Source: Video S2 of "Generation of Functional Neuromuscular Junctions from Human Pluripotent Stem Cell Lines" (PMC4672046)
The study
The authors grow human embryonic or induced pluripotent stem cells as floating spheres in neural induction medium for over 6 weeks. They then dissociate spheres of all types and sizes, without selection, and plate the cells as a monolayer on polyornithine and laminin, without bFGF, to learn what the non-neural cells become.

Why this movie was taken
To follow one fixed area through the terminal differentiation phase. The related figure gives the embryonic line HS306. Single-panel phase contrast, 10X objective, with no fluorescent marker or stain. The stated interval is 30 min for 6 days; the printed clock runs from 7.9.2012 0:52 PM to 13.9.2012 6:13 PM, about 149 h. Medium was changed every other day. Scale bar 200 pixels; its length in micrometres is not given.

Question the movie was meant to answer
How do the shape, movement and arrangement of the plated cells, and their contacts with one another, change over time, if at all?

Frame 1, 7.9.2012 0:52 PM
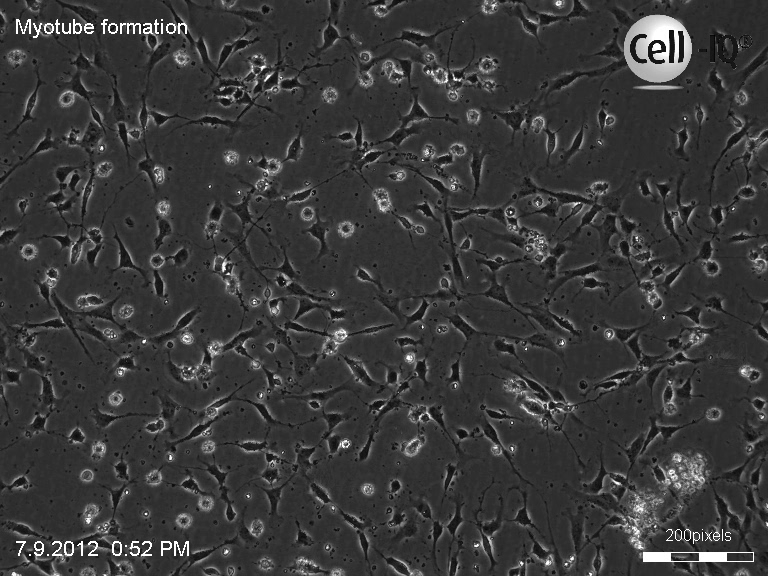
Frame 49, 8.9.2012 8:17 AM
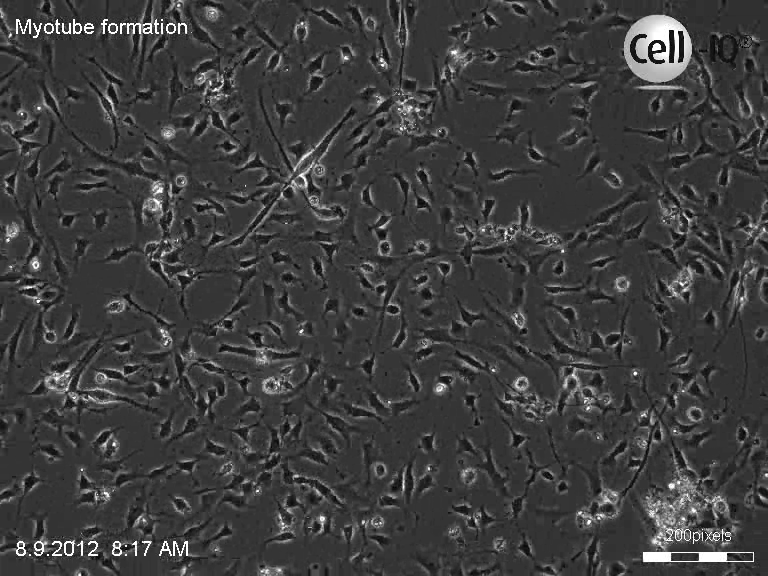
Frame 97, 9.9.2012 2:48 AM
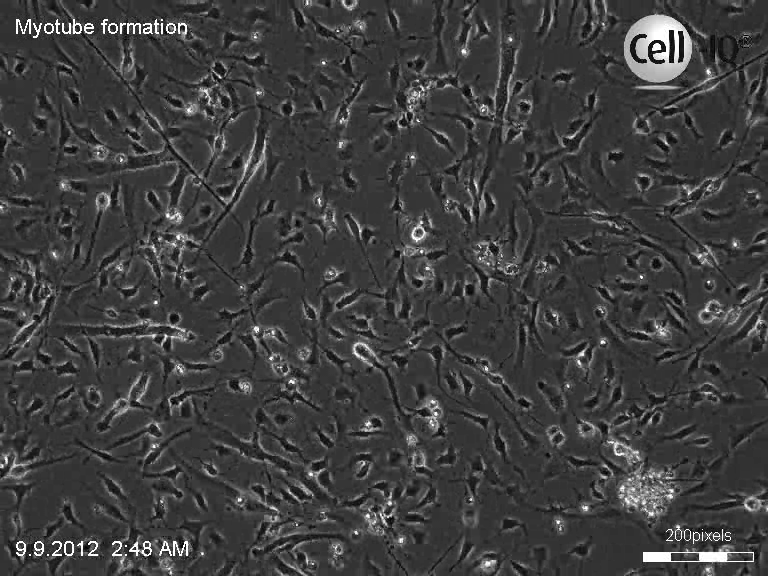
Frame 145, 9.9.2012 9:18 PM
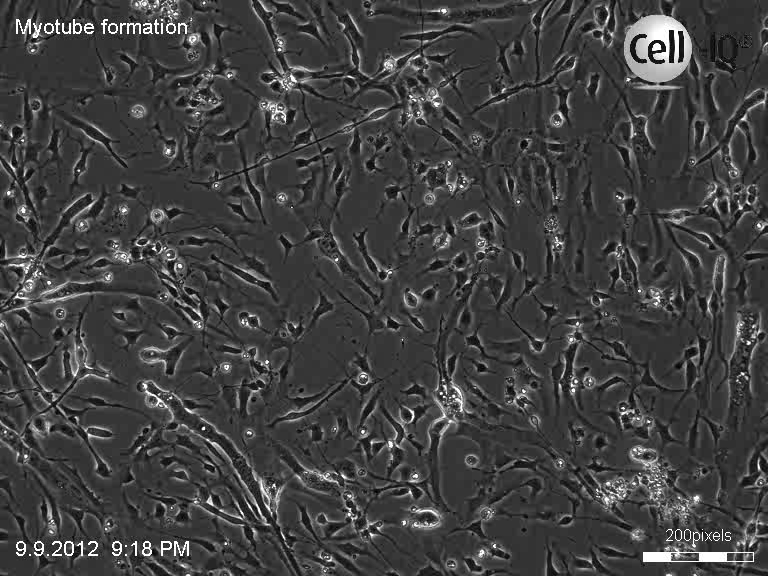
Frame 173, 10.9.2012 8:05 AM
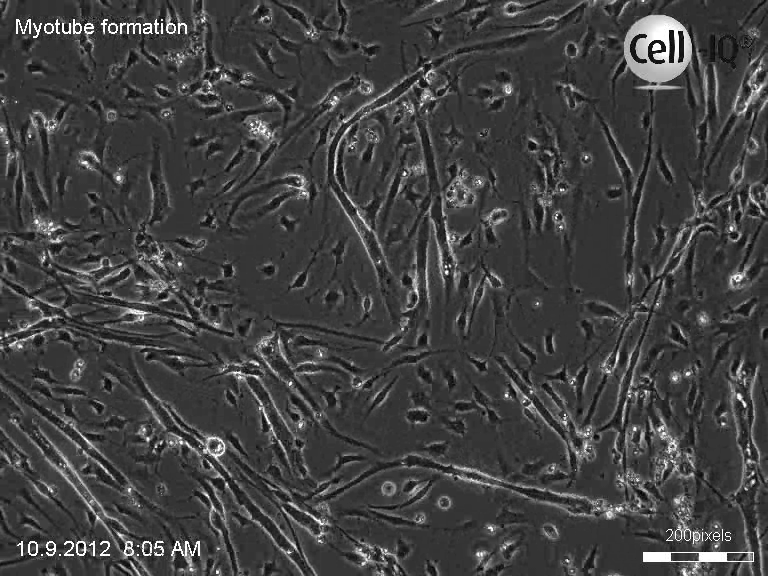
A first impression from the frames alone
Strands repeatedly re-form along one route to the aggregate, long before the whole culture aligns. Seen: in sampled frames around 33, 66, 77, 88, 97, 121, 143 and 154, elongated cells or beaded chains lie along much the same upper-left to lower-right line ending at or near the aggregate, though the individual strands come apart between times. The later main bundles share a similar diagonal, while field-wide orientation is still near chance in this period. Inference: the aggregate may act as an anchor or attractant, or earlier cells may leave matrix or a strained path that later cells follow. Such substrate memory could seed the later order. The background does not mention it.

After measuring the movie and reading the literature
Cells hold one diagonal line for days
In the one culture area filmed, cells at one spot kept the same diagonal line toward a clump for about two days, largely along a chain of cells that stayed in place for at least a day of it, and this line did not predict how the culture later aligned.

What could not be tested comes first: no stain shows matrix, no label identifies cells, and no movie lacks the aggregate. All claims concern one route beside one aggregate in one movie.

The route is real. I measured local cell orientation and compared random straight lines. The 25 most persistently aligned of 6,000, all one site, fell in this corridor over frames 22-154. A line chosen from frames 22-50 alone stayed at the 99th, 94th and then 82nd percentile later. Orientation remained correlated over 18 h, more than in the other blocks of the field. Drift and splices do not explain it.

"Repeatedly re-form" is only partly right. The upper line was occupied in 48 of 48 enlarged views, and a granule-bearing chain was visible in 33 of 33 views of frames 43-112, about 27 h. The upper segment is never misaligned; only the stretch next to the aggregate comes and goes. The picture also changes most slowly here. A resident chain with intermittent links to the aggregate is therefore my leading account, at about one half.

One result counts against that being everything. Orientation at the route outlasts what image persistence predicts, in 8 of 10 route blocks, including one near the aggregate where the image changes fast. The chain is also not clearly present at the start or the end of the period. Cells probably succeed one another along the line, and may take direction from neighbours or from matrix. The movie cannot separate these, and no view shows an empty upper line being reoccupied. So the reader's memory idea is neither shown nor excluded.

The aggregate had surrounding cells more radial than chance in frames 87-186, and in frames 87-154 also with the route sector removed. It did not detectably do so in frames 22-86, when the route already existed. It may be a later anchor; one aggregate cannot show cause.

Seeding of final order is not supported. Maps of frames 4-86 do not predict later maps in 9 of 9 comparisons; frames 122-186 increasingly do. Route alignment is gone in frames 187-240, and the block turns by some 30-40 degrees. A weak diagonal bias across the whole field exists early.

The paper shows this field in Figure 1C,D and mentions only mobility and fusion. The nearest study opened, PMC13594122, directly demonstrates orientation stored in matrix in myoblast cultures; PMC8257581 does so for footprints of MDCK cells. What remains is a single, modest case.

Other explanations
1. Direction handed on to successive cells, by neighbour contact or by deposited/strained matrix. For: regression excess in 8 of 10 route blocks, incl. one near the aggregate with little image persistence; matrix memory is established in other cultures. Against: no view shows the upper line empty and then re-used (0 of 48); field persistence decays steadily; route score is -0.002 in frames 187-240. Contact and matrix cannot be separated here. About 0.30 as the main cause.
2. The aggregate alone attracts or orients cells. For: radial order in frames 87-186 (residual 0.29-0.34; 0 of 370-380 random centres as high), still there with the route sector removed in frames 87-154 (0.08 and 0.14; 0.3% and 0% of 300 as high). Against: in frames 22-86, when the route already exists, it is not distinguishable (13% and 6%; without the route sector 47% and 17%); strongest persistence is 140-225 px away; distance to the aggregate does not predict persistence (Spearman -0.09). Random centres overlap; n is one aggregate. Loss of radial order in frames 221-300 coincides with its dispersal but also with field-wide alignment. About 0.12.
3. Chance, field-wide bias and post hoc choice. For: one site, nearby axis, hold-out rank falling to the 82nd percentile. Against: survives subtraction of the global axis. About 0.07.
4. Drift, splice or overlay: not in frames 22-154. About 0.01.
Seeding of later order, a separate claim, is not supported: local maps of frames 4-86 against three later windows give r -0.14 to 0.06 (9 of 9 comparisons without positive prediction); frames 87-121 give 0.06-0.11, one of three reaching about 2.4 null SD; frames 122-154 give 0.15-0.24 (about 1.9-3.3 SD), frames 155-186 0.29-0.51. Late registration is less certain, which could hide a weak link.

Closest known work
Nearest: PMC13594122 (passages opened). Differentiating primary myoblasts deposit matrix mirroring their orientation, and reseeded cells on the stripped matrix recover the pattern. Same: location-fixed orientation in a myogenic monolayer. Differs: dense culture, topological defects and a direct matrix test; here a sparse mixed culture with a resident chain and no matrix test.
PMC8257581 (passages opened): MDCK cells leave long-lived fibronectin/laminin footprints that determine their future path; single cells on patterns.
PMC10198726 (passages opened): leader neural crest cells remodel fibronectin into a scaffold for trailing cells; embryos and model.
PMC8478414 and PMC11141631 (abstracts only): radial alignment in confined fibroblasts; myotube-matrix alignment on anisotropic substrates.
Left as new: only this description of one chain-linked line outlasting image texture in a sparse mixed human culture, later lost.

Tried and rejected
Automatic aggregate tracking locked on to the scale bar, so a fixed centre set by eye was used. Granular debris as a general cause of persistence: Spearman 0.09. Persistence of the image as the full explanation: rejected by regression. Aggregate-radial order as the origin of the early route: not found in frames 22-86. Overlapping lines, blocks and centres mean that percentiles and SDs are descriptive, not independent p-values.

